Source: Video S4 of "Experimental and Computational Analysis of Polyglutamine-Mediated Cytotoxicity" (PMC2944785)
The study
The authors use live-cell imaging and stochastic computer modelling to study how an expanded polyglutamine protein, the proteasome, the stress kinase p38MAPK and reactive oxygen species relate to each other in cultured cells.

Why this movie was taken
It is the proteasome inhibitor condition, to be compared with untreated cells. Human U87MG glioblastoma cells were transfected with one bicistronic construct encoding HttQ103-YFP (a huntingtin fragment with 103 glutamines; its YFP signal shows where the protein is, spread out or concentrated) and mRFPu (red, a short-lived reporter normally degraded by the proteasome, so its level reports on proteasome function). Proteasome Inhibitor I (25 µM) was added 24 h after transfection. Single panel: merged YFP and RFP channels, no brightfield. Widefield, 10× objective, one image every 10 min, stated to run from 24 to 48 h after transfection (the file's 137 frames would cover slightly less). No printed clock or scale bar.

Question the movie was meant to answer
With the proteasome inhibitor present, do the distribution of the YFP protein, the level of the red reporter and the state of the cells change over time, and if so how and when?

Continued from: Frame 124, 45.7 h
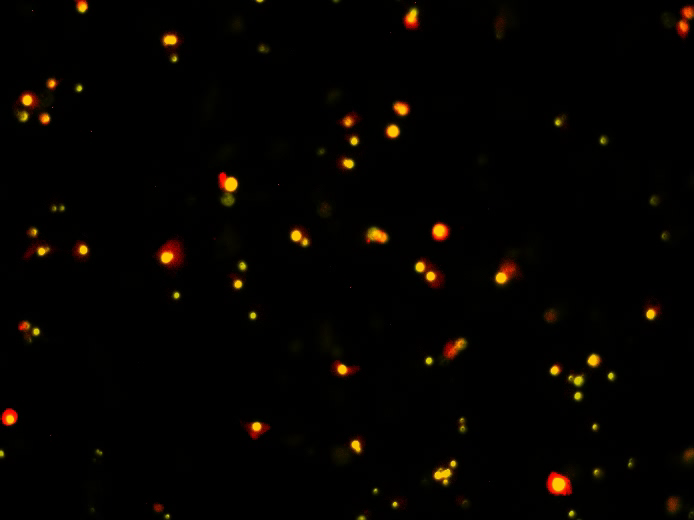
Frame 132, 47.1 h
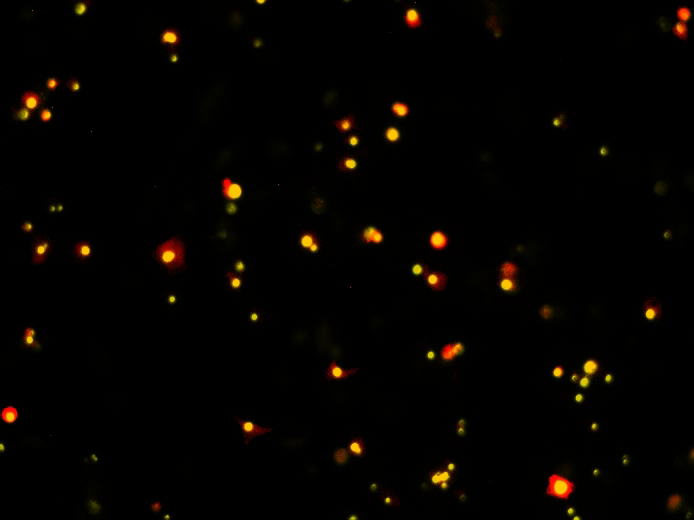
HttQ103-YFP shows no clear new nucleation, so the switch is close to exhausted. One of the two right-margin signals that had sharpened spreads back into a dim disc by 47.1 h, as expected if that cell lifts, rounds or leaves focus rather than seeding. Conversely, the dim disc below the large left-centre inclusion becomes compact again, arguing against dissolution.

A top-left inclusion cell loses its mRFPu halo at about 46.4–46.9 h, while its YFP focus remains. Membrane rupture would release soluble reporter and leave the insoluble inclusion, although flattening or renewed degradation is possible.

Other cells remain active. The triangular inclusion cell low and left of centre draws out a long mRFPu-filled process again from about 46.2 h, and a far-left focus closes onto its red neighbour by 46.9 h. A faint cell beside the lower-centre inclusion rounds up with clearer mRFPu; in the companion brightfield version it changes from flat to a small refractile sphere, so concentration explains at least part of the gain. The strongest mRFPu cell grows short points but keeps its reporter, and the red response remains uneven.

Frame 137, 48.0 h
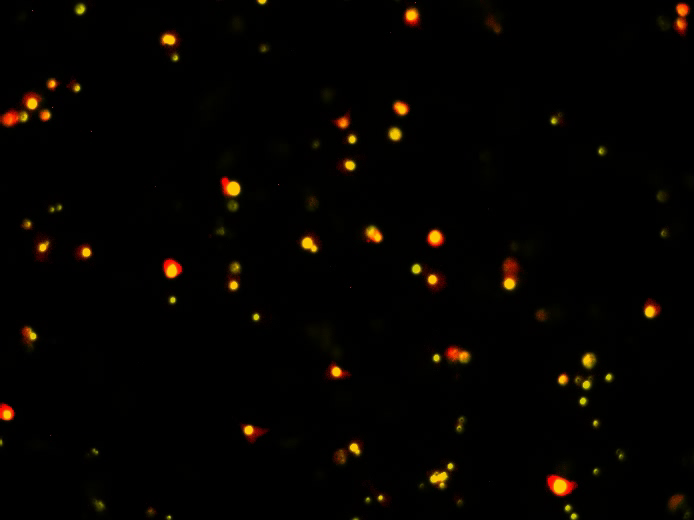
The large inclusion cell at left abruptly contracts. It stays broadly spread with dim mRFPu until 47.8 h, then by 48.0 h is a small, intense body around its focus, with about half its previous area, and refractile in the companion brightfield version. Ten minutes is too short for new synthesis to explain this, so the cell has probably concentrated existing reporter by rounding, with its membrane intact. Stress, death or mitotic entry could cause this; the movie gives no outcome.

An mRFPu-rich cell appears suddenly at the upper-left edge at 48.0 h, probably drifting in from outside the field. Below and right of centre, a red body and its YFP-rich partner become distinguishable side by side by 47.8 h, favouring overlap over fusion for this pair. The triangular low-left cell shortens its process again, and the strongest mRFPu cell smooths into a teardrop, still retaining reporter.

HttQ103-YFP shows no clear new seeding. Over 24 h nearly all visible cells converted, and the field's total mRFPu roughly doubled, though unevenly between cells. Inclusions and total mRFPu also rise in the companion untreated movie, so neither trend alone can be credited to the inhibitor.

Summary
Cells make aggregation-prone HttQ103-YFP and short-lived mRFPu from one message. HttQ103 behaves as a nucleation-limited switch: it stays soluble until a seed forms, then the diffuse pool collapses onto it, usually within 10–40 min. At 24.0 h most visible cells were diffuse and a few already held inclusions. Conversions began by 24.2 h and continued through dim and bright cells alike. Compact foci rose from about 15 at 24.0 h to 53 at 31.0 h and 82 at 36.9 h, then only to about 90. The brightest left cell and its lower neighbour held out until 41.2–41.7 h, and a cell right of centre until 42.4–42.8 h. After about 43 h few diffuse cells remained and clear seeding nearly stopped. Some dim cells made several small foci; a few rounded cells showed weak central foci that may only reflect their thickness.

mRFPu followed no such switch. Its total over the field, corrected for YFP, was about 1.5 times the 24 h level at 31 h, 1.8 times by 34.6 h and 2 times from 43 h. The strongest cell contributed little to that rise. Clearly positive bodies roughly doubled in number, yet many inclusion cells stayed dim and some lost their reporter. Several converted cells kept a separate mRFPu body, so inclusions did not capture all the reporter. Many inclusion cells continued to move and change shape throughout.

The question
The movie answers largely for change over time, less for cause. HttQ103-YFP is mainly diffuse at 24.0 h, mixed at 31.0 h, mostly in inclusions by 38.1 h, and almost entirely so at 43.0 and 48.0 h. mRFPu about doubles, mostly between 29 and 35 h and unevenly; contraction, cells entering at the edges, saturation and YFP correction make the size approximate. Cells round, migrate and re-extend. In the companion brightfield version of this field, spread cells increasingly give way to rounded, refractile and vacuolated ones (refractile area about 3% rising to 6%), but death still needs a viability dye.

The untreated companion also forms inclusions and gains mRFPu, so neither trend alone shows an inhibitor effect. More diffuse cells remain there at the end, its foci rise less (about 26 to 74), and most of its cells stay spread (refractile area about 0.6% to 1.3%). This fits more complete aggregation and more stress with inhibitor. However, each condition is one field, and the treated cells already had more mRFPu relative to YFP at the start, before the drug could act, so preparation or display settings also differ.

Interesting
1. Seeding time was poorly predicted by expression. Of the three brightest diffuse cells at 24.0 h, one converted by 24.4 h and two waited until 41 h, while dim cells seeded at any time. In yeast, mutant huntingtin inclusions need a threshold concentration, but above it waiting time depends little on concentration (PMC8368079). Chance nucleation, or hidden differences in chaperones or cell state, would fit. I am fairly confident of the pattern, not the cause. Test by tracking single cells, fitting waiting times against YFP level, and adding a chaperone reporter.

2. The strongest mRFPu cell kept its inclusion and reporter for 24 h while rounding and re-extending repeatedly, with no sustained rise in measured reporter, although its signal saturates. Severe degradation failure may be survivable, but this is one cell, already bright before the inhibitor could act, and high expression could explain its signal. Test with a proteasome activity probe, an expression-matched stable mRFP control and a viability dye.

3. Some inclusion cells lost mRFPu while the focus persisted. At 28.7–29.0 h one such body lost its refractility in the brightfield companion in the same frames, as rupture would predict. At 39.9–40.7 h another lost its halo gradually, fitting shrinkage or slow leakage. Conversely, foci with little reporter can sit inside spread cells, so neither foci nor mRFPu alone scores survival. My confidence is moderate. Test with propidium iodide, a membrane marker and confocal imaging.

